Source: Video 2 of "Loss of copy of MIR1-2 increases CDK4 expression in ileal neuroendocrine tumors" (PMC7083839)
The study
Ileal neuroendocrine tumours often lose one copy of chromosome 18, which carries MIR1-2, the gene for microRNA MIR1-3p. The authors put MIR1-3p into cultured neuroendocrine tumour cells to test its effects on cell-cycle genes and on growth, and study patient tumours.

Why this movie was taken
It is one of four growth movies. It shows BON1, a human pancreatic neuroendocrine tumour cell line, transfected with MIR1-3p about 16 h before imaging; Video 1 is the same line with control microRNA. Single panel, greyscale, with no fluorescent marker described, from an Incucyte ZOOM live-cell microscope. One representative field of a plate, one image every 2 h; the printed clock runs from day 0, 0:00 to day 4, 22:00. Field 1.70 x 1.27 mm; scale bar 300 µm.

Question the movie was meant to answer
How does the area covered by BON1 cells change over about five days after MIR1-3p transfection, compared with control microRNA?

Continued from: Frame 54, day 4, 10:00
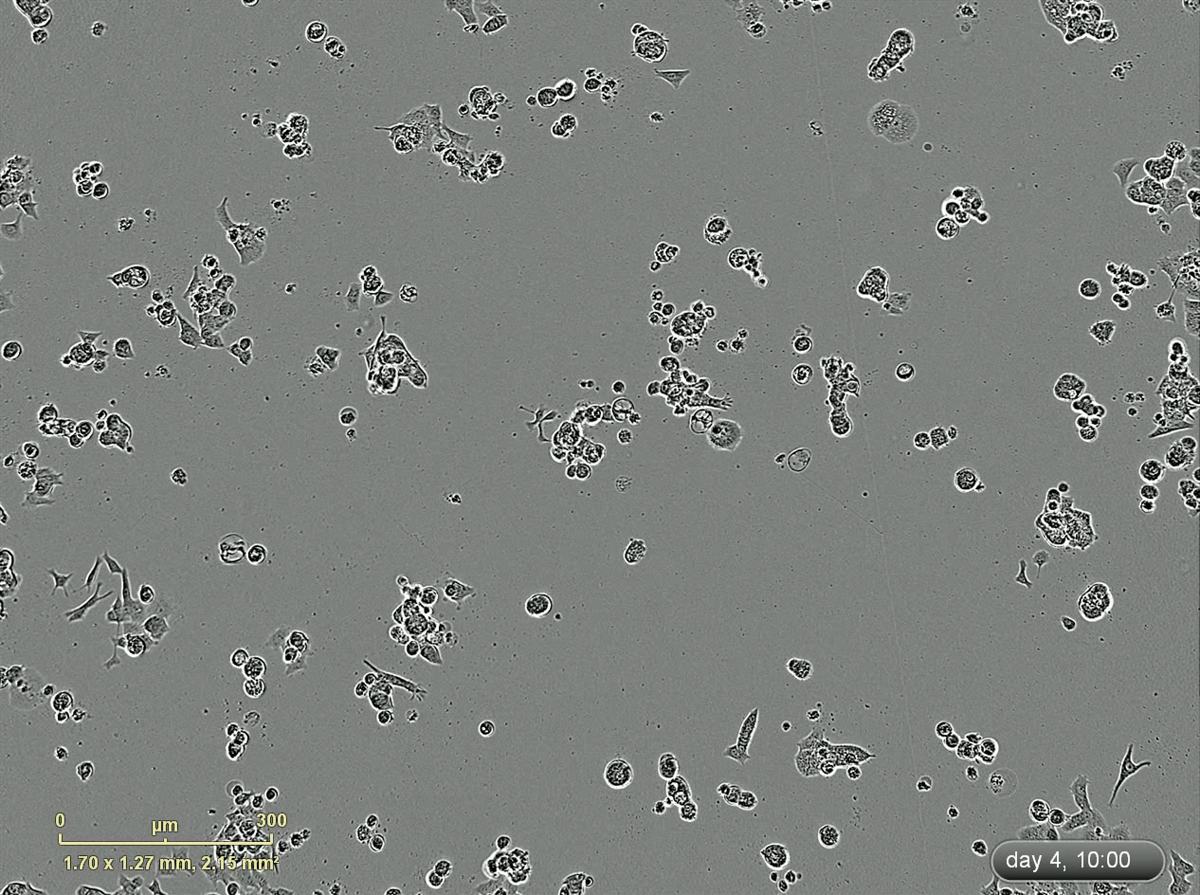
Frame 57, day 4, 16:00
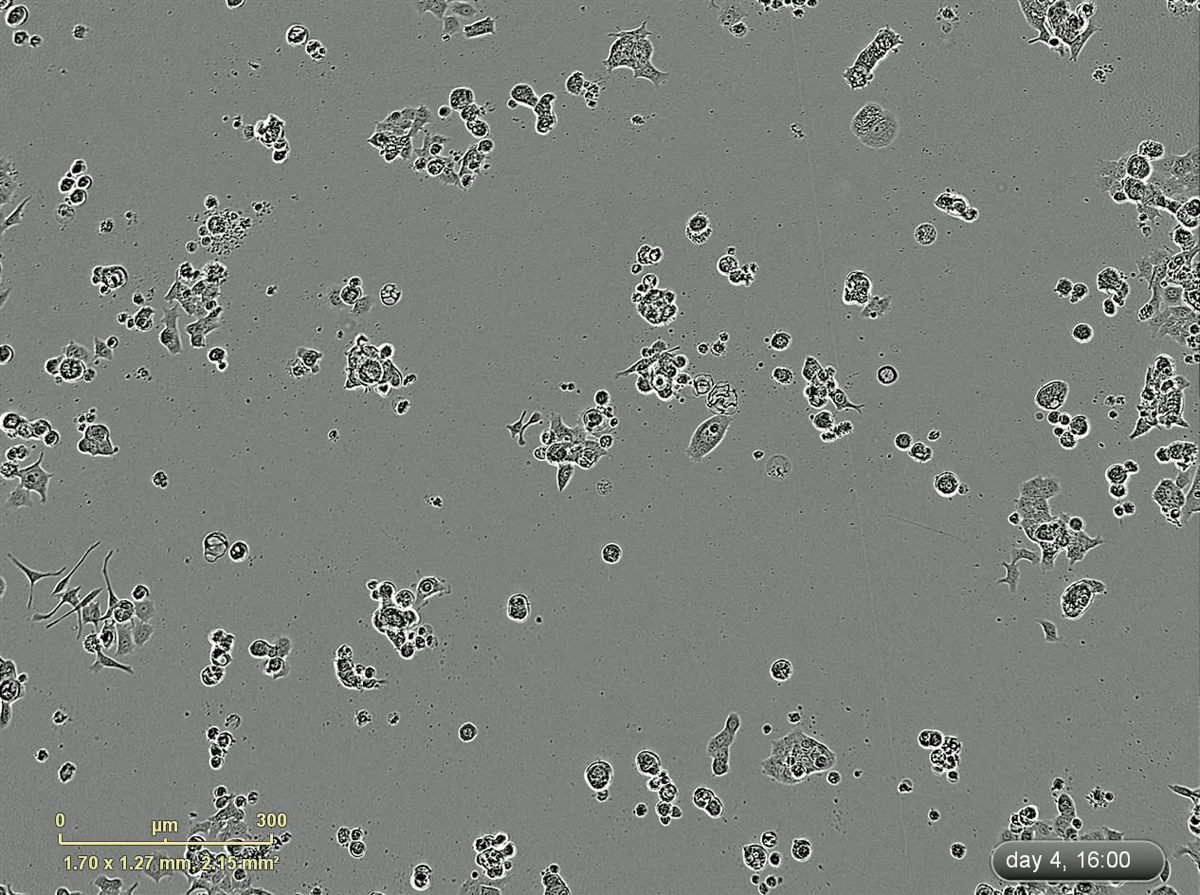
BON1 cells are spreading, extending processes and probably dividing while one flattened cell dies outright; the gains win, and the footprint rises from about 16 to 18% in six hours. At the lower left, star- and spindle-shaped cells lengthen into long, thin arms by 14:00 and keep them, probably through actin protrusion with microtubule support. The smooth mass near the top relaxes into a broad, cornered sheet by 16:00, reversing its contraction; the triangular cell it left behind is no longer separate and has probably rejoined. The large, flat, disc-like cell beside the central aggregate becomes angular by 12:00 and a long spindle by 16:00, as if it had polarised.

In the right part of the field, a compact round cell, one of the two former disc-like partners, is replaced by two smaller cells at 12:00 that remain at 16:00, a probable division. Its flat partner instead rounds up and stays single.

In contrast, the pointed, spread patch above the left-hand island is intact at 12:00 but a beaded mass ringed by fragments at 14:00, which fits apoptosis. The enlarged ring near the centre opens, then fades to a granular ghost, supporting membrane rupture. Another round cell is two-lobed at 12:00 and single again by 14:00, so that one is no birth.

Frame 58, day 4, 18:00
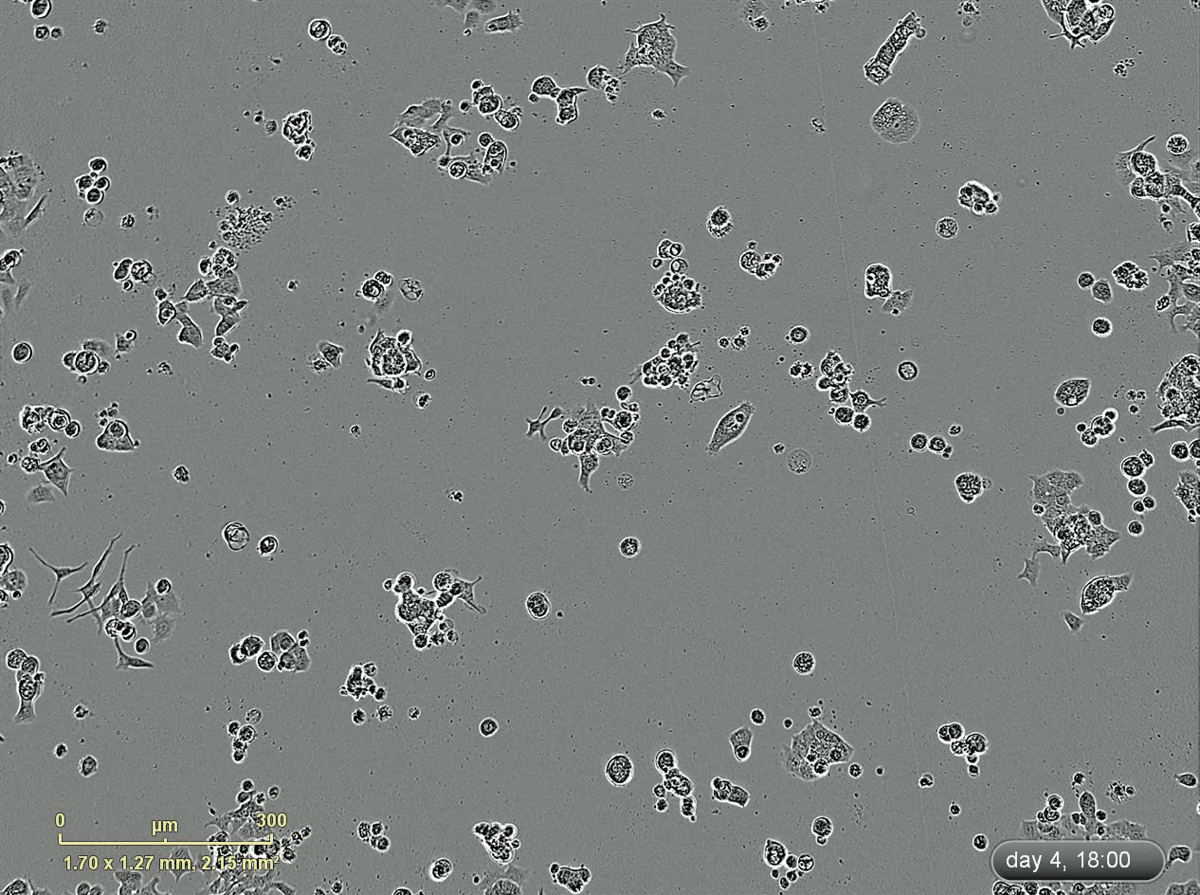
BON1 clusters are merging and flattening while a dead cell finishes breaking up, so contacts change more than coverage. In the close-up, a short column of round cells now touches the small group beside it, whose cells have spread into flat neighbours with a shared border. Migration and cell–cell adhesion probably explain the larger island without a birth. Higher up, a compact cell flattens and joins the left-hand island as gaps open between that island's own cells. The crescent-shaped clump nearby instead contracts into a granular mass.

The corpse above the left-hand island loses its remaining core and becomes a patch of scattered fragments by 18:00, strengthening the reading of apoptosis. Near the centre, the balloon and adjacent ring are replaced by one crumpled remnant, consistent with membrane rupture.

The long-armed cells keep their processes. A round body newly visible beside them could be a daughter, a rounded neighbour or a drifting cell, so it does not establish division or a MIR1-3p effect.

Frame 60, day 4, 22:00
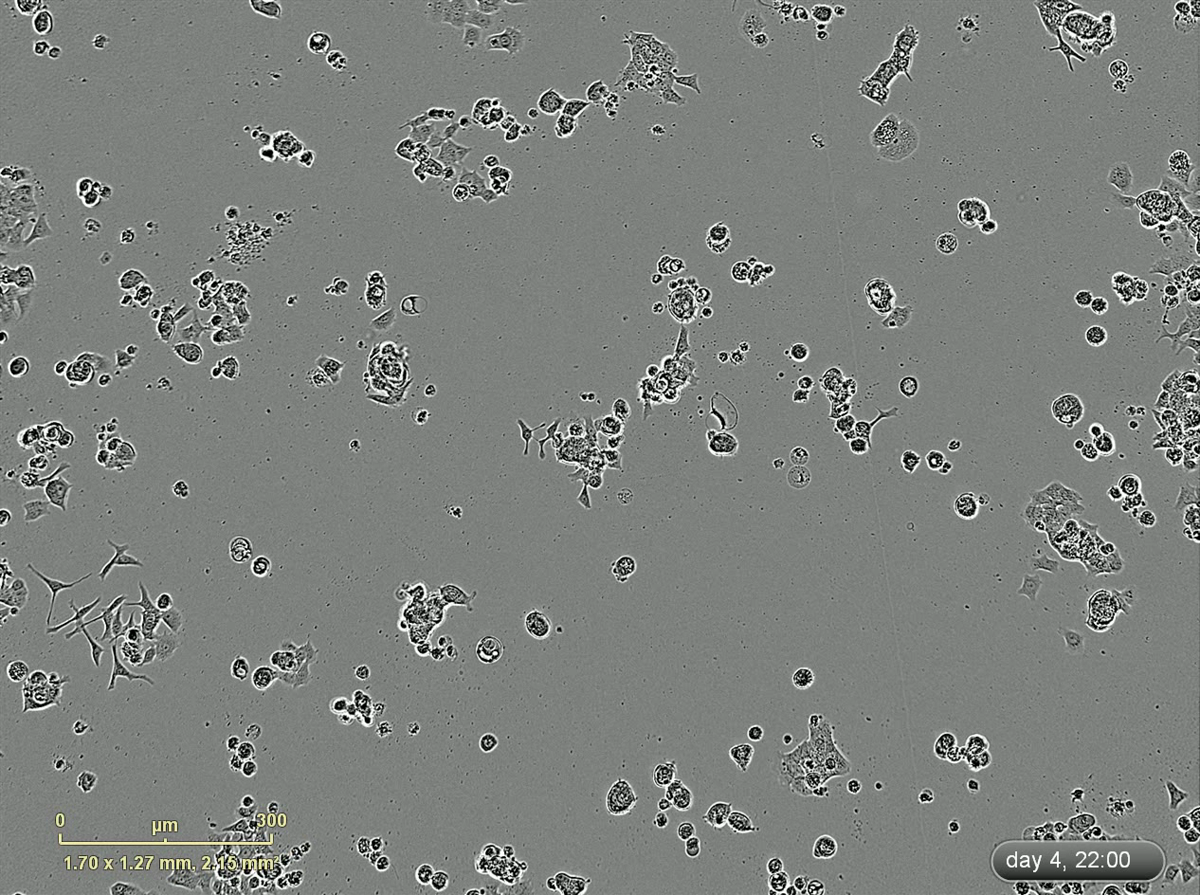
BON1 cells end the movie as they spent most of it, changing shape and contacts more than adding ground. The large spindle-shaped cell right of the central aggregates is round by 20:00, and the likely same cell is still single at 22:00, arguing against brief mitotic rounding followed by normal division. In the close-up, a pointed oval cell also rounds steadily, probably as adhesion weakens.

At lower left, the longest arms shorten and several separate star- or spindle-shaped cells appear. Some "long arms" were therefore probably overlapping cells now moving apart, so the higher count is not secure evidence of births. One central aggregate sends a pointed cell up to the cluster above, bridging them.

Left of centre, a small granular body becomes a clear ring with collapsed contents, consistent with failing volume control. After nearly five days about four fifths of the plastic is still bare, so a shortage of space does not explain the weak growth; slow division, death and poor spreading can. The control field is nearly confluent by now, so the weak growth goes with the MIR1-3p plate, within the limit of one field each.

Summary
BON1 cells attach, divide and gather into islands, so the area they cover reflects birth, spreading, contact and death together. At day 0, 0:00, about 16 h after transfection, they are mostly scattered singles and small clusters. Swelling begins early: an empty ring appears at 6:00, and cells with clear spaces follow on day 1. A probable division occurs at day 0, 22:00 to day 1, 0:00, and more follow on day 1 (16:00 to 22:00), day 3 (0:00) and day 4 (0:00, 10:00 and 12:00), some leaving two cells that persist. The cycle is therefore not blocked in every cell. Other apparent births proved unreliable, because two-lobed bodies often become single again. Balloons, rings and ghosts recur to the end, and between day 4, 12:00 and 18:00 a spread cell fragments as in apoptosis. Survivors keep spreading, rounding and re-spreading. By day 4, 22:00 islands are larger, but most plastic is still bare.

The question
BON1 coverage rises slowly: 4.7% at day 0, 0:00, 8.7% at day 2, 0:00, 12.6% at day 3, 8:00 and 18.8% at day 4, 22:00, a fourfold gain with a footprint doubling time near 58 h. The control (Video 1) starts at 6.6%, doubles in about 28 h over the first three days, reaches 48% at day 3, 8:00 and ends nearly confluent. So MIR1-3p transfection goes with much slower expansion, not a full stop. Control cells form flat sheets; here many cells stay rounded, swell or die, so fewer divisions, death and weak spreading may all contribute. Other work reports G1 arrest, CDK4 loss and loss of RB1 phosphorylation after MIR1 overexpression in NET cell lines [PMC8533727]; this movie cannot show the cycle phase. It is one field per condition, with unequal starting density, and the areas include corpses and bright cell edges.

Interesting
1. Some cells balloon, hold collapsed contents, then become ghosts (day 0, 6:00 to day 4, 22:00). About five clear rings are present at day 2, 16:00 and day 3, 8:00; I recognise none in the control then, though it has one at day 1, 8:00. Failed volume control or vacuolar death could explain this; transfection toxicity is an alternative. I am confident of the swelling, not its cause. Test with membrane-integrity and caspase dyes, plus a mock-transfected control.

2. A pair of large, granular, disc-like cells in the upper right forms from one cell by day 1, 22:00, then grows from about 2,000 to 3,900 µm² by day 3, 16:00 and shows no further division by day 4, 22:00. A disc beside the central aggregate, already present at day 0, 0:00, also shows no division. This might be growth without cycling, as in senescence, but giant flat cells occur in the control too. Confidence that MIR1-3p causes it is low. Test with DNA content, EdU and senescence-associated β-galactosidase.

3. Star- and spindle-shaped cells with long arms gather at the lower left from day 2, 20:00. They could be a clone or a neurite-like state. Similar cells occur in the control, and unmodified BON1 cells are known to bear dendrite-like extensions [PMC7471701], so a MIR1-3p effect is doubtful. Test by lineage tracing and staining for chromogranin A, vimentin and neuronal tubulin in both conditions.

